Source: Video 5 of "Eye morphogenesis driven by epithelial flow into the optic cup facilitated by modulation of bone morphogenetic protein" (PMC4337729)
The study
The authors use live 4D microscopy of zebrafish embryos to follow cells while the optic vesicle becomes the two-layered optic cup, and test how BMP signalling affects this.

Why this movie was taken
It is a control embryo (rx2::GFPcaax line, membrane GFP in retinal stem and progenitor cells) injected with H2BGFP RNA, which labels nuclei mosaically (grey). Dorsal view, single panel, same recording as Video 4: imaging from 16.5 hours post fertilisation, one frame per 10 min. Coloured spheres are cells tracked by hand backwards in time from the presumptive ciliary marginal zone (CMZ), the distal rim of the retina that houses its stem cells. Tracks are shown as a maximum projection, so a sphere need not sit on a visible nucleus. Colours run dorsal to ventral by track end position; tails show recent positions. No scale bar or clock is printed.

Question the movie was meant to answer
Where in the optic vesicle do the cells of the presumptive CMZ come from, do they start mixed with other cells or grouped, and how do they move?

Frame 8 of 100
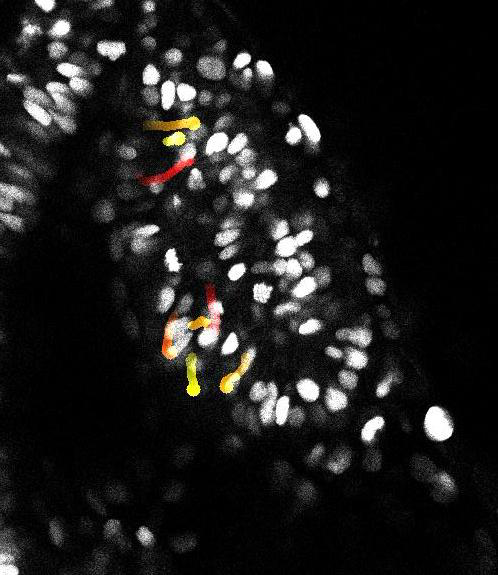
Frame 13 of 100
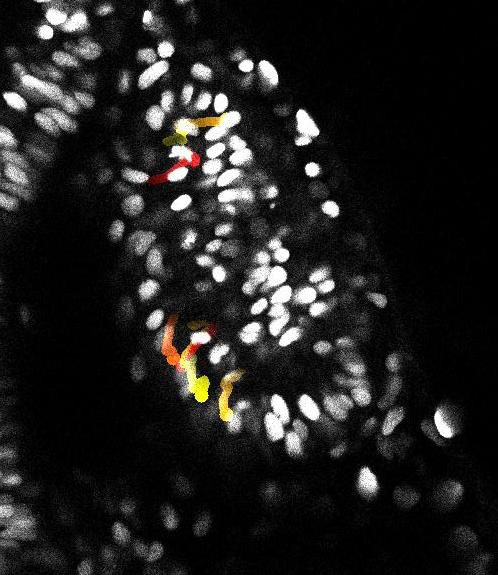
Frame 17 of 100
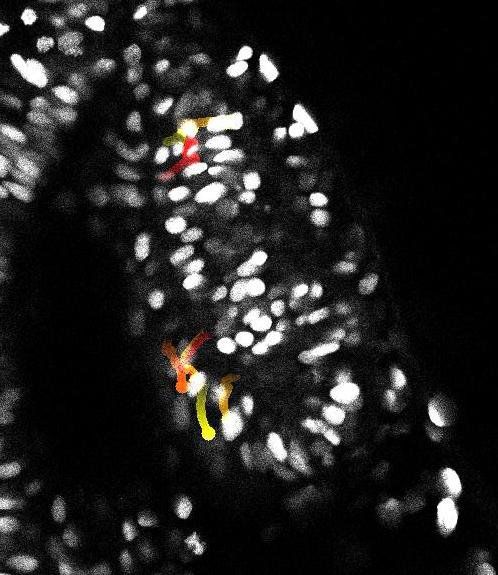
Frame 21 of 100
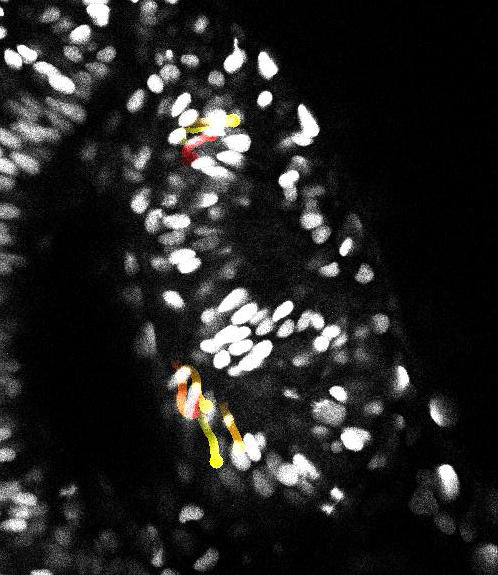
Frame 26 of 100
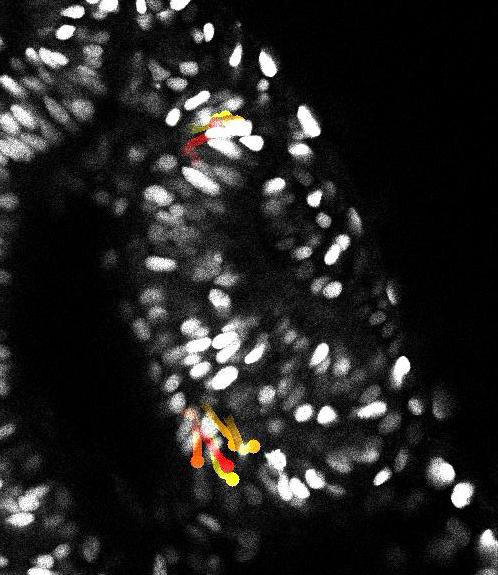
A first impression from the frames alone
Rim flow and cup bending are offset in time: flow starts first, nearly stops while bending continues, then resumes as bending ends. Seen: tracked precursors at both ends already travel in frames 3-8, whereas a clear brainward shift of the lens-facing layer is first noted in frames 8-13. In frames 40-52 the posterior leaders slow or almost halt while retinal nuclei and the back of the lens still shift brainward. In frames 56-73 posterior cells speed up and curl over the edge as the back of the lens stops moving brainward. Inference: bending and rim involution may have separable drivers, for example basal shape change and rim cell migration, rather than one simply pulling the other. The slow phase coincides with nuclei near the rim lining up into a palisade, so packing may act as a temporary brake. Only five posterior cells were followed and movement in depth is hidden, so the pause could partly be travel along the viewing axis.

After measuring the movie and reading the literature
Rim flow slows but does not stop
In one zebrafish eye, four of four measurable future stem cells moved 30-55% slower across the image for about two hours while the retina's inward shift was also fading, but most did not stop, and movement in depth could not be measured.

What could not be tested matters most. Three-dimensional speed needs the stacks, retinal curvature could not be traced, and no second embryo gave a readable rim speed. Everything below is posterior cells of one embryo seen in projection.

During optic cup formation the lens-facing layer bends inward while outer-layer cells flow around the rim to join it. The first reader proposed that flow starts first, almost stops while bending continues, and resumes as bending ends.

The start is partly right. Posterior tracks already move in frames 2-8, and brainward shift of the lens-facing layer is clear only after about frame 10. But lens-facing nuclei move posteriorly at the same time, so some of that early travel is shared by both layers.

The slow phase is there, but weaker than stated. Four of four measurable tracks slow by 30-55% between frames 28-40 and 40-52. Three of four drop briefly to about 2 px per frame or less, in sequence; none stays there throughout. All four rise afterwards, but only one regains its earlier speed. The hand-placed RPE-border arrow in Video 3 also dips and recovers. Untracked outer nuclei in Video 4 slow from 1.0 to 0.67 degrees per frame without stopping, yet fall further to 0.33 and do not recover; in the band just inside, rimward drift ceases in frames 41-57. Both speak against a simple pause and restart.

Bending is not a steady background either. Brainward movement of the back of the retina fades through the same window and ends at about frames 52-58. The offset therefore reduces to tracked cells and arrow still moving once the shift has ended.

I first thought that turning a corner explained the dip. That failed: path speed falls as well, tracks are nearly straight, and only one of four cells turns sharply while slow. A moderate real slowdown of unknown cause is the best reading (about half), with hidden depth movement next. Packing as a brake rests on coincidence alone.

Separate drivers are already in print. The source argues that bending is unlikely to power flow and sketches two phases. Sidhaye and Norden, the nearest paper opened, showed rim migration continuing when basal actomyosin is inhibited, and reported track-averaged speeds that would hide a transient. Only the slowdown is left as new, and it needs three-dimensional tracks from several embryos.

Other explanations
(a) Travel in depth hidden by the projection, 25%. For: the spheres are a maximum projection and the paper finds dorso-ventral movement, mostly ventrally (28% of ventral movement). Against: fixed-plane nuclei in Video 4 also slow. Needs 3D tracks; not run.
(b) Cells turning the posterior corner, so that net speed under-reads, 5%. I tested this and it failed: path speed falls too (A 8.5 to 4.2, B 7.9 to 3.6, red 5.1 to 3.3, orange 5.1 to 3.5) and straightness in 40-52 is 0.90-0.97; only 1 of 4 cells (A) makes its sharp turn during its slow window. For a place effect: 3 of 4 cells (A, B, red) are slowest at x 318-335, orange at 283.
(c) Steady deceleration of the flow, with no separate pause, 10%. For: Video 4 outer band falls monotonically. Against: 4 of 4 tracks and the arrow rise after 52.
(d) Hand-tracking or display error, 7%. Three-point averaging of spheres would blur a dip, not make one, but hidden heads cost accuracy.
(e) Packing as a brake, 3%. Nuclei near the rim do line up, but that is coincidence in time only; untested.

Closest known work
Nearest: PMC5380436 (Sidhaye and Norden 2017, opened at passages). Same: rim flow and basal shrinkage are separate processes; rim cells keep migrating under Rockout while invagination is delayed. Differs: perturbations rather than timing; rim speed is track length over duration, so a transient would not show; reads opo morphants as impaired rim migration, unlike the source. PMC4337729 (source, opened): same recording, two-phase flow, flow without bending; no slowdown reported. PMC5110244 (opened at passages): basal constriction folds the retina; involution seen particularly from 20 hpf at the posterior border. PMC8530511 (opened at passages): RPE stretching as a third force; no pause in passages read. PMC7044464 and PMC6262791 seen in search only, not opened. What is left as new: only the slowdown itself, in one embryo and in 2D.

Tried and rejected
My own first explanation, that turning the corner makes net speed under-read, failed its test. Tracing the lens-retina gap followed the lens interior; only the back edge is used. Drift by phase correlation was unreliable. Automatic head detection also picked up tails. Single-point patch following sometimes slipped, match scores down to 0.2-0.5. Subtracting Video 4 from Video 5 failed because the images differ. Rim speed in Video 1 failed (correlation 0.08-0.28) and Video 2 was unreadable; neither counts as absence.

